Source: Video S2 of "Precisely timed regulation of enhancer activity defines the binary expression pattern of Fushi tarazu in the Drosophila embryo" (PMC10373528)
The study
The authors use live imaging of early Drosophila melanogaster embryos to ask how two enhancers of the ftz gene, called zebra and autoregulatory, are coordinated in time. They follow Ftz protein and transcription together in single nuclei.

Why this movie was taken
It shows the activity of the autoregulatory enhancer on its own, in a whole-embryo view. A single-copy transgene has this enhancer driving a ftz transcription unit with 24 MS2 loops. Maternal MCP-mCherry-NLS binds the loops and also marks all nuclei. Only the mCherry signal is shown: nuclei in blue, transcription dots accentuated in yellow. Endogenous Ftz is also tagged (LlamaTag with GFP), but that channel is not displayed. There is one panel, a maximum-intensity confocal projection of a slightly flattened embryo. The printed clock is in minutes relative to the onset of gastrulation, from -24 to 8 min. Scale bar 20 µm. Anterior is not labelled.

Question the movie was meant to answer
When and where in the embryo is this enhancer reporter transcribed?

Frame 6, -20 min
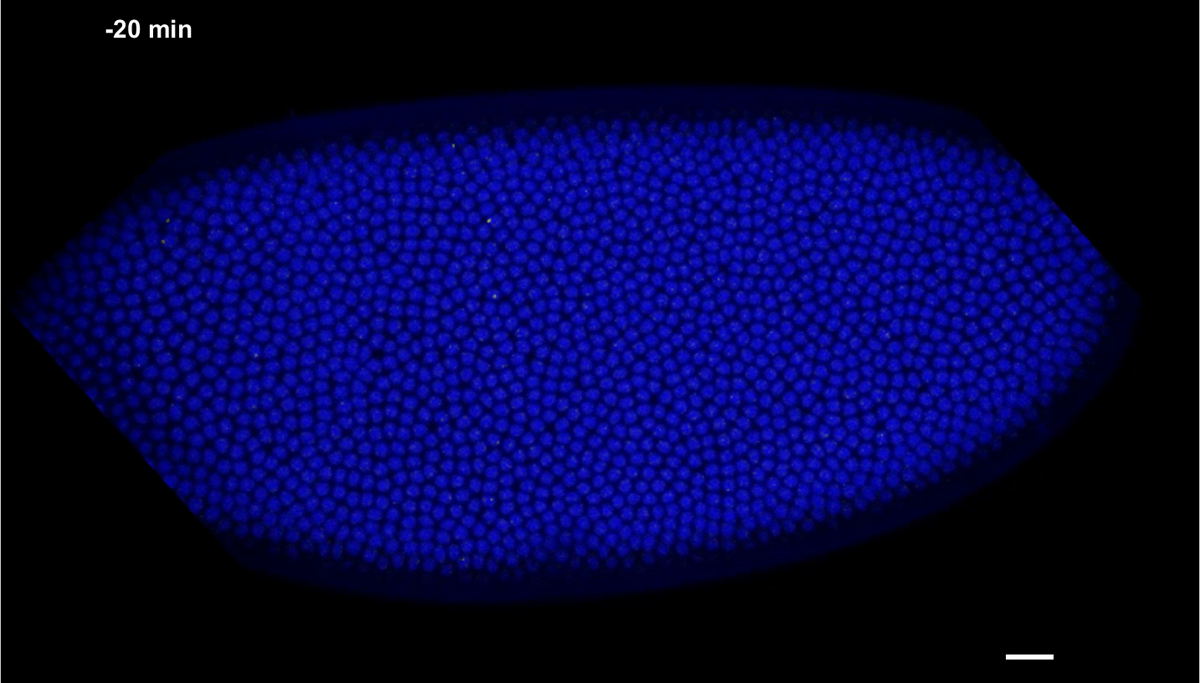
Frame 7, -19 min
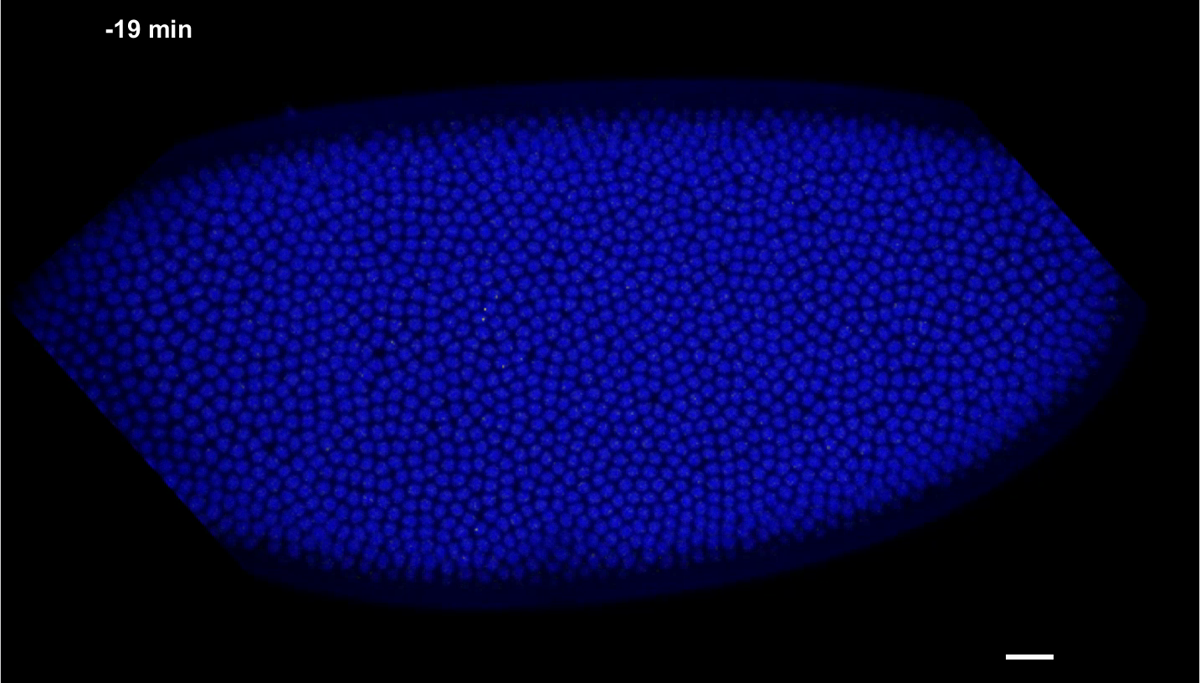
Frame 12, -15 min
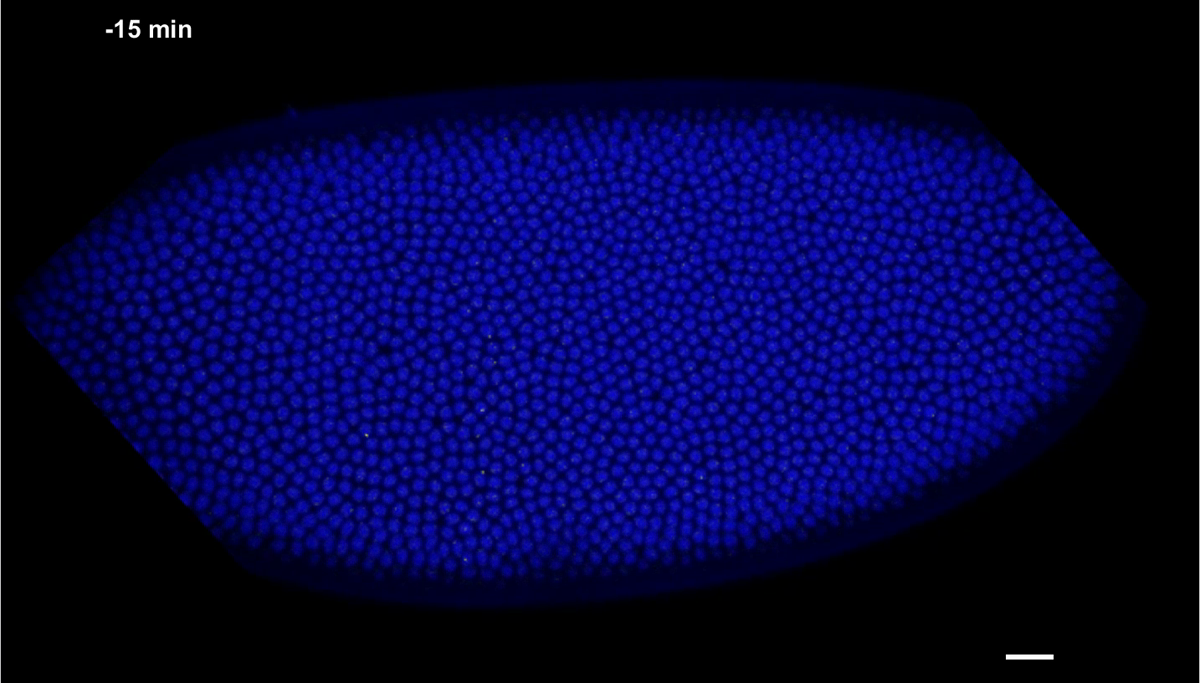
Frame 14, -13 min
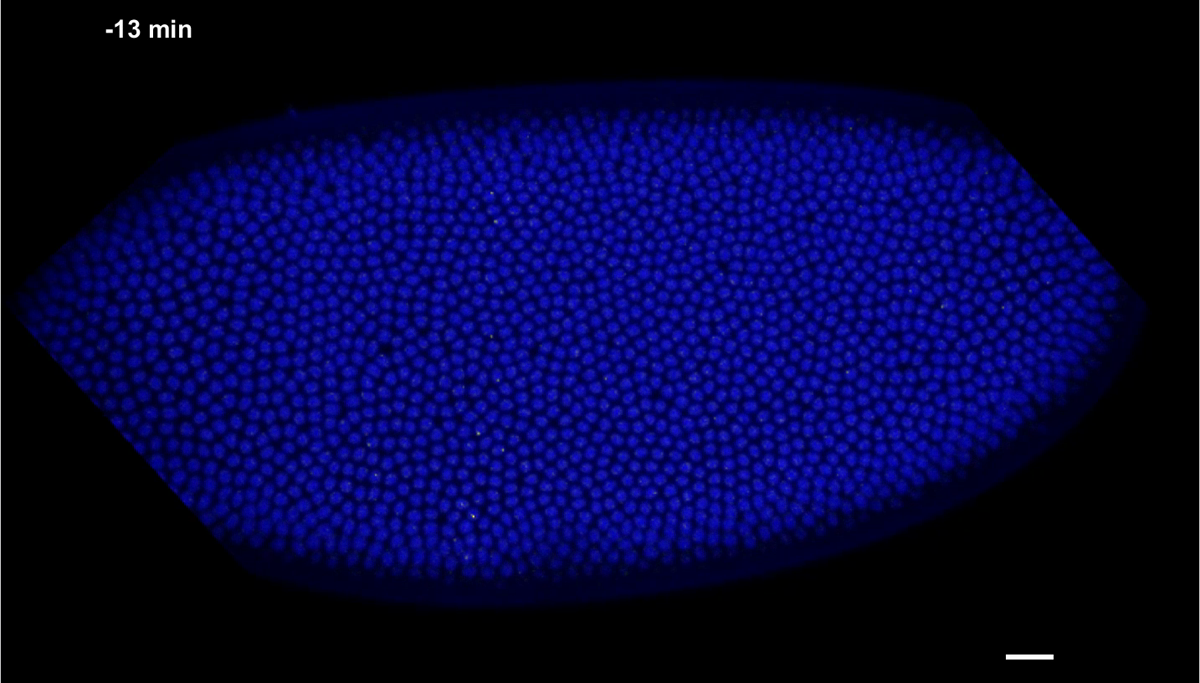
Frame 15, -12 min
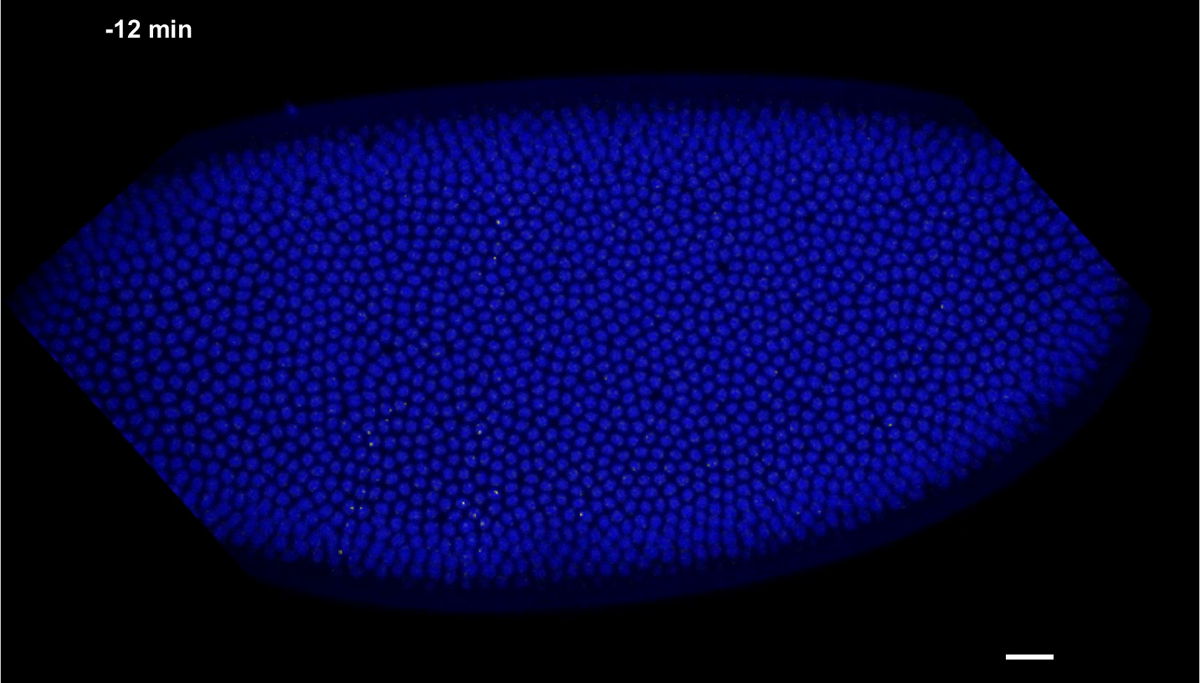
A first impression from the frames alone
The autoregulatory enhancer becomes competent stripe by stripe, and stripe 5 lags although its Ftz is expected early. Seen: loci line up first at stripe 2 (clear by -13 min), then stripe 1 (-12 min), stripe 3 (-8 min) and stripe 7 (-7 to -3 min). Stripe 4 follows, and then stripes 6 and 5. Stripe 5 has only a few edge loci from about -7 min until close to gastrulation. From other work, stripe 5 is among the early ftz stripes, so the simple model that more Ftz turns the enhancer on sooner does not predict this order. Inference: a stripe-specific repressor, a second activator, or a different Ftz threshold or exposure time gates the element. A shared late timer alone would not stagger the stripes by roughly ten minutes.

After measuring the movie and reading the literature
A ftz enhancer lights up stripe by stripe
In two recordings of living fly embryos this enhancer reporter turned on in stripe 2, then stripe 1, then the other stripes, while stripe 5 had few active spots but was not reliably late; why stripe 2 starts early is untested, though the reporter carries part of another stripe 2 enhancer.

Does the autoregulatory ftz enhancer switch on stripe by stripe, with stripe 5 lagging behind its own Ftz protein?

The stripe 5 lag did not survive testing. In Video S2 first appearances in stripe 5 do not differ from stripes 3 or 4, and bootstrap support for stripe 3 before 5 is only about 0.75. In Video S3 it is 0.26-0.46, and stripe 5 tends to precede stripe 4.

What holds is the front of the sequence. Stripe 2, then stripe 1, leads the other stripes in two of two recordings of this reporter. Stripe 2 is under way by about -23 to -18 min in S2, depending on the dot threshold, and already at -29 in S3. Stripe 6 is late in both. The order of 3 and 4 is weaker: significant at one threshold but not another. Lower parts of stripes also lead upper parts.

Stripe 5 is sparse in both movies, about 8 dots per frame at peak against 14 or more in S2, with normal dot and nuclear brightness. I did not count nuclei per stripe. The paper's active fractions at gastrulation are about 0.45 in both stripes 4 and 5, so stripe 5 may not be unusual per boundary nucleus. Its bursts are also shorter than stripe 3's.

Stripe 5 protein really is early: in Video S1 its contrast reaches half near -15 min, ten minutes before stripe 3 and fifteen before stripe 4. That is another embryo, so the mismatch with reporter timing is indirect. The authors already make the point: stripes 3, 4 and 5 activate at similar times although they form at different times, so a timer fits better than a threshold. Their medians drift by about two minutes, and Ftz at first burst is higher in stripe 5 than in 3.

Early stripe 2 has a plain candidate cause. Fig S1A draws the reporter over most of a 2+7 stripe enhancer and part of a 1+5 enhancer, and deletion work shows that stripe-specific elements supply early ftz stripes. This is inference. Stripe 7 does not start with stripe 2, and Ftz is itself high around stripe 2 early on, so Ftz remains possible.

No mechanism is shown. A reporter without the 2+7 overlap, with Ftz measured per nucleus in all seven stripes of several embryos, would separate the explanations. Figures 5 and S3 were read only as text and legends.

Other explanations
R1 Curvature or focus hides stripe 5: against, brightness and sharpness are normal and sparsity recurs in S3; 5%.
R2 Onset follows Ftz amount: fits early 2 and 1, and 3 before 4; does not fit stripe 5 or the paper's threshold and heat-shock tests; 15% as sole cause.
R3 Stripe 5-specific repressor or threshold: fits higher Ftz at first burst, but untested; against, the paper's active fraction in stripe 4 (about 0.45, Fig 3H) equals stripe 5 (about 0.45), so stripe 5 is not unusual against 4 among boundary nuclei; 12%.
R4 One global timer: explains stripes 3-5 (Fig 3L), not early 2 and 1; 20% as sole cause.
R5 Chance: early 2 and 1 recur in 2 of 2 movies; 5% for these. Order among 3, 4 and 5 may well be chance or embryo variation.

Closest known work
PMC10373528 (source, opened): same reporter; plots stripes 3-5, rejects a Ftz threshold, proposes a timer. Left as new: only that stripes 2 and 1 lead (2 of 2 movies) and the possible link of early stripe 2 to the 2+7 overlap.
PMC12752513 (opened, passages only): nearest other paper. Deletions of the ftz stripe 2 element and of both 7-stripe elements; stripe-specific elements supply early stripes, UPS does more than autoregulate, and without both 7-stripe elements stripe 1 comes first and stripe 4 is absent. Differs: fixed tissue, no live timing of the isolated upstream element.
PMC8527495, PMC5035143, PMC6001374: search abstracts only, not opened.

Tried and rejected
Stripe 5 dim through curvature: rejected. Stripe 5 later than 3 or 4: not supported in either movie. DV gradient as sole cause: within the lower region stripes 2 and 1 still lead, but the upper region is blurred. Detector check: it finds abundant zebra dots in S5. Early protein tracks of stripes 3, 4 and 6 merge before about -15 min and were not used. Not run: nuclei per stripe, Ftz per nucleus at first firing, construct without 2+7.

